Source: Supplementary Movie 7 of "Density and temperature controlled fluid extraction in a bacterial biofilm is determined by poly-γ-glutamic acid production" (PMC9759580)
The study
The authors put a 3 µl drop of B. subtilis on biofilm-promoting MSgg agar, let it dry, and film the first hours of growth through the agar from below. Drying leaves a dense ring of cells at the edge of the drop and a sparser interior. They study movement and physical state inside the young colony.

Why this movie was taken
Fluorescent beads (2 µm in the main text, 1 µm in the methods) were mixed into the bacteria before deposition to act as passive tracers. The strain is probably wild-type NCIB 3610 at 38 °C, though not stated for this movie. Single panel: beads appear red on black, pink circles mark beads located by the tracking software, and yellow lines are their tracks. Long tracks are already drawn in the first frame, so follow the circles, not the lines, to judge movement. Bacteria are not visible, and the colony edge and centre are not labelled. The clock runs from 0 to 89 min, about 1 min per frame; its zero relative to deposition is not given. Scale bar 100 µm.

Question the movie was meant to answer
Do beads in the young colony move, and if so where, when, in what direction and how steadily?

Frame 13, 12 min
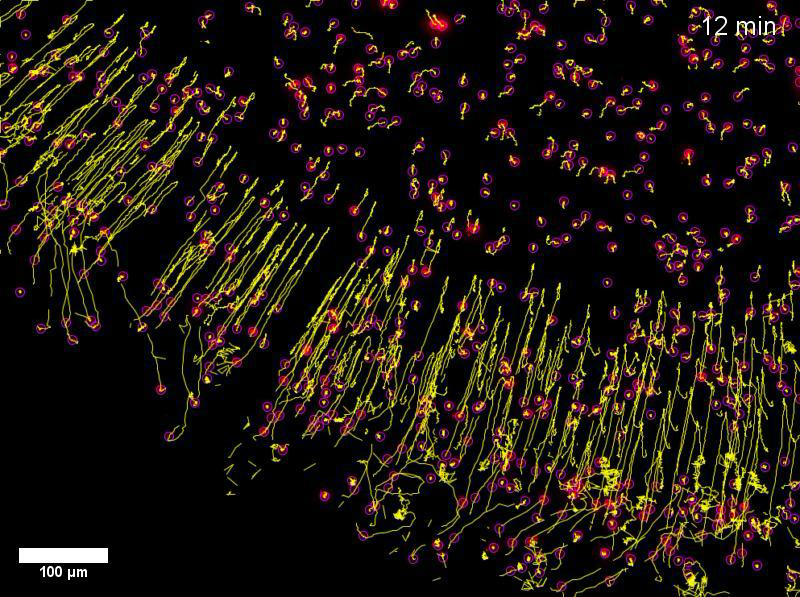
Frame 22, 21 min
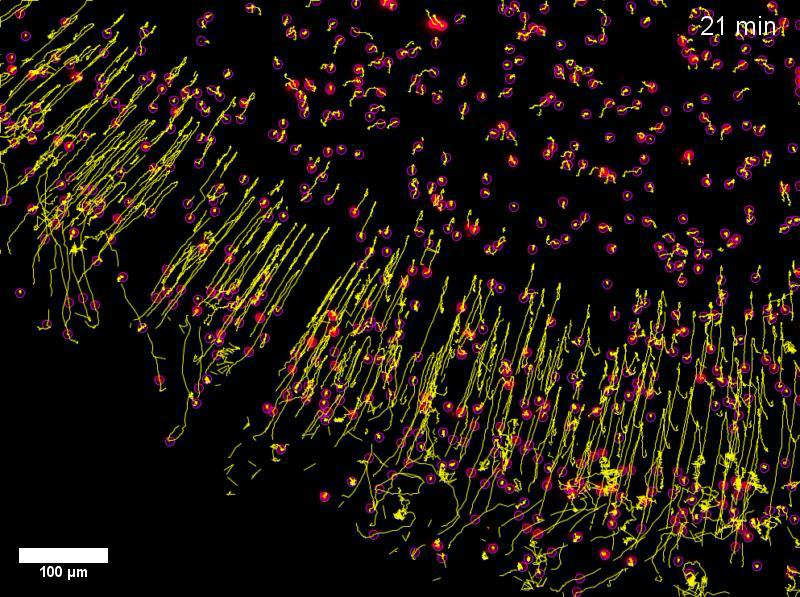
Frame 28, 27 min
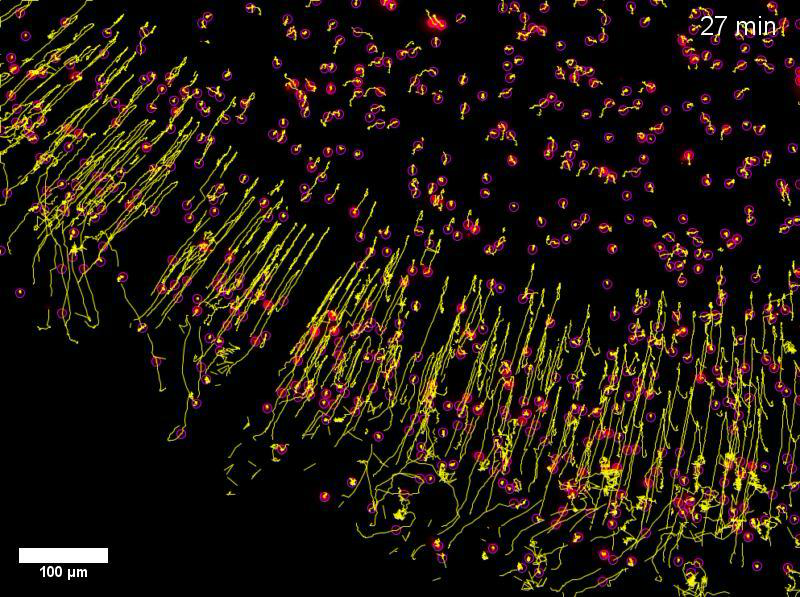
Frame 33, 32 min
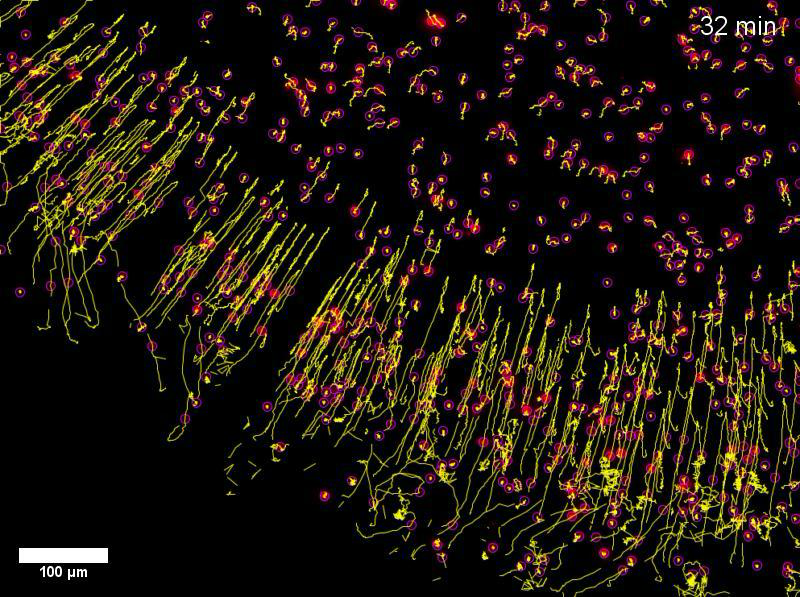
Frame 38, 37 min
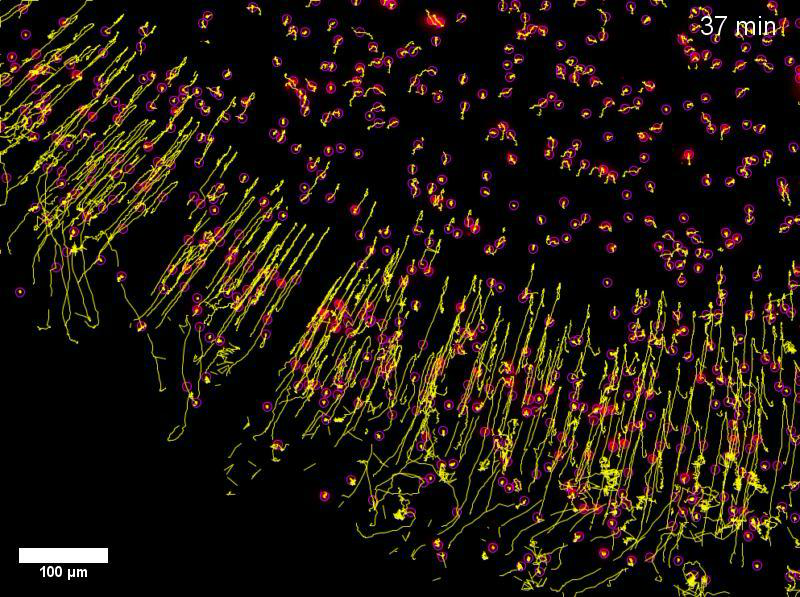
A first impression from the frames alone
Two bead populations share the same place: blurred travellers pass sharp beads that stay fixed. Frames: diffuse beads advance together with nearly constant spacing while compact beads beside them hold position. One outlying traveller overlaps a fixed bead at about 37 min and re-emerges beyond it by about 42 min. Inference: the rim may be stratified, with a fluid-rich layer moving over cells or beads held near the agar. One colony region would then be in two mechanical states at different heights.

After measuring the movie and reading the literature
Moving beads are not blurrier than fixed ones
In one movie of a young bacterial colony, some tracer beads drift inward while others in the same band stay put, as the authors already report, but measurement finds no sign that the drifting beads are blurrier, so there is no evidence here for two layers.

When a young B. subtilis colony draws fluid from the agar, beads in its outer band drift toward the centre. The first reader saw more: drifting beads looked blurred, beads that stayed put looked sharp, and the two lay side by side. If true, fluid might slide over anchored cells. The deciding test, bead height, cannot be run on this movie.

The mobility half holds. Inward movers travel at a median 2.0 µm/min, fastest at 15-45 min and almost stopped after 75 min, in the same band as stationary beads; 64 fixed positions shifted a median 2.3 µm in about 75 min. Close neighbours are uncommon: a median 40 µm separates mover from tracked fixed bead, though merged pairs are missed. The paper already reports beads pushed along and beads that stay embedded, and Fig. 1f shows this field.

The blur half fails. With yellow lines masked, 206 mover tracklets have width ratio 0.20 and 449 fixed ones 0.24, the reverse of the claim. Added blur and wide synthetic beads raise the measure, though it is blind among very sharp ones. At matched brightness the brighter beads agree; the excess in dim fixed beads may be background. Beads that moved then stopped did not sharpen (28 beads). The reader's criterion for refutation is met.

Why it looked otherwise is not established. I suspected the overlay, since a fixed bead's track collapses to a compact yellow dot. Saturated yellow does separate the classes (AUC 0.77), but apparent peakedness with the overlay included does not (AUC 0.51). Movers are slightly brighter (AUC 0.64).

The named overlap is probably the outlying bead near x=190, y=400. It passes at clock 35 with centres 9-10 µm apart; only drawn circles touch. A search at 89 fixed positions found no pass-over, against 30 at 356 random points. Merging beads break tracks, so this neither shows beads at different heights nor proves that fixed beads obstruct movers.

One accidental probe is ambiguous. At frame 39 the image dims for a single frame; cores dim alike (0.68 v 0.66), while halo and ring changes are smaller for movers. It could be a focus jump or a lamp dip.

Layering is not disproved: an objective of 10x or less through 4 mm of agar and compressed, overlaid video hide small offsets. Swarms do carry beads in fluid about 15 µm above the cells. No other opened movie has beads. What survives, moving and embedded beads, is already published.

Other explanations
1. Vertical stratification, fluid layer over fixed layer (about 12%). For: both states in one band; the paper calls the rim multi-layered. Against: movers not wider; the same bead does not sharpen on stopping, n=28; the cited overlap is a side-by-side miss of 9-10 µm; 0 pass-overs at 89 fixed positions (affected by merging). At frame 39 (clock 38) core brightness falls equally in 60 movers and 93 fixed beads, 0.679 v 0.659, p=0.89, but halo and ring changes are smaller for movers (-2.7 v -5.0; 0.82 v 0.72), which I did not test and which could reflect local haze or a real difference. The frame may be a focus jump or a lamp dip, so it is only suggestive.
2. Lateral patchiness at one height, fluid paths between solid patches (at least as plausible as 1; not separable without z). For: median distance mover to fixed 40 µm; fewer pass-throughs at fixed positions than at random points (0 of 89 v 30 events at 356). Against: both counts are biased by merging of close beads.
3. Clumps or brighter beads transported preferentially (weak). For: brightness AUC 0.64. Against: large overlap.
4. Motion blur (very unlikely): 2 µm/min is 0.03 µm/s; exposure not stated, so inference.
5. Tracking error making false fixed beads (unlikely): isolated fixed beads keep place by eye and 64 hold position within a median 2.3 µm.

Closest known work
Nearest: PMC9759580 (source, opened): same movie; reports moving and embedded beads; does not mention blur or height of beads. What is left as new: nothing supported.
PMC4613199 (passages read): B. subtilis swarm on 0.5% agar, 200 nm beads about 15 µm above the cells, flowing in a surface film; same idea of fluid at another height, but depth was found by refocusing. It also cites a stationary upper surface in E. coli swarms.
PMC6881698 (abstract and passages): nanorod tracers travel about 2 µm above bacterial swarms; a precedent for layered flow in a different system.
PMC7925071 (passages read): 1 µm beads in enterobacterial and Enterococcus biofilms, a few trapped near the coverslip and others mobile; 3D confocal, no directed flow.

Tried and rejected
Ring-colour detection failed under bright beads, replaced by masked red-disc detection. The crossing and neighbour counts in a check (0 crossings, 10/1104) are discarded: sampling was by track index, not time. The persistent-position search crashed at too high a threshold and was rerun with a lower one. The overlay explanation, my first choice, was weakened by the direct peakedness test and is no longer claimed. Yellow-core averages did not separate the classes clearly. The frame-39 probe is ambiguous between focus and lamp. A measured pass-over was sought and not found.

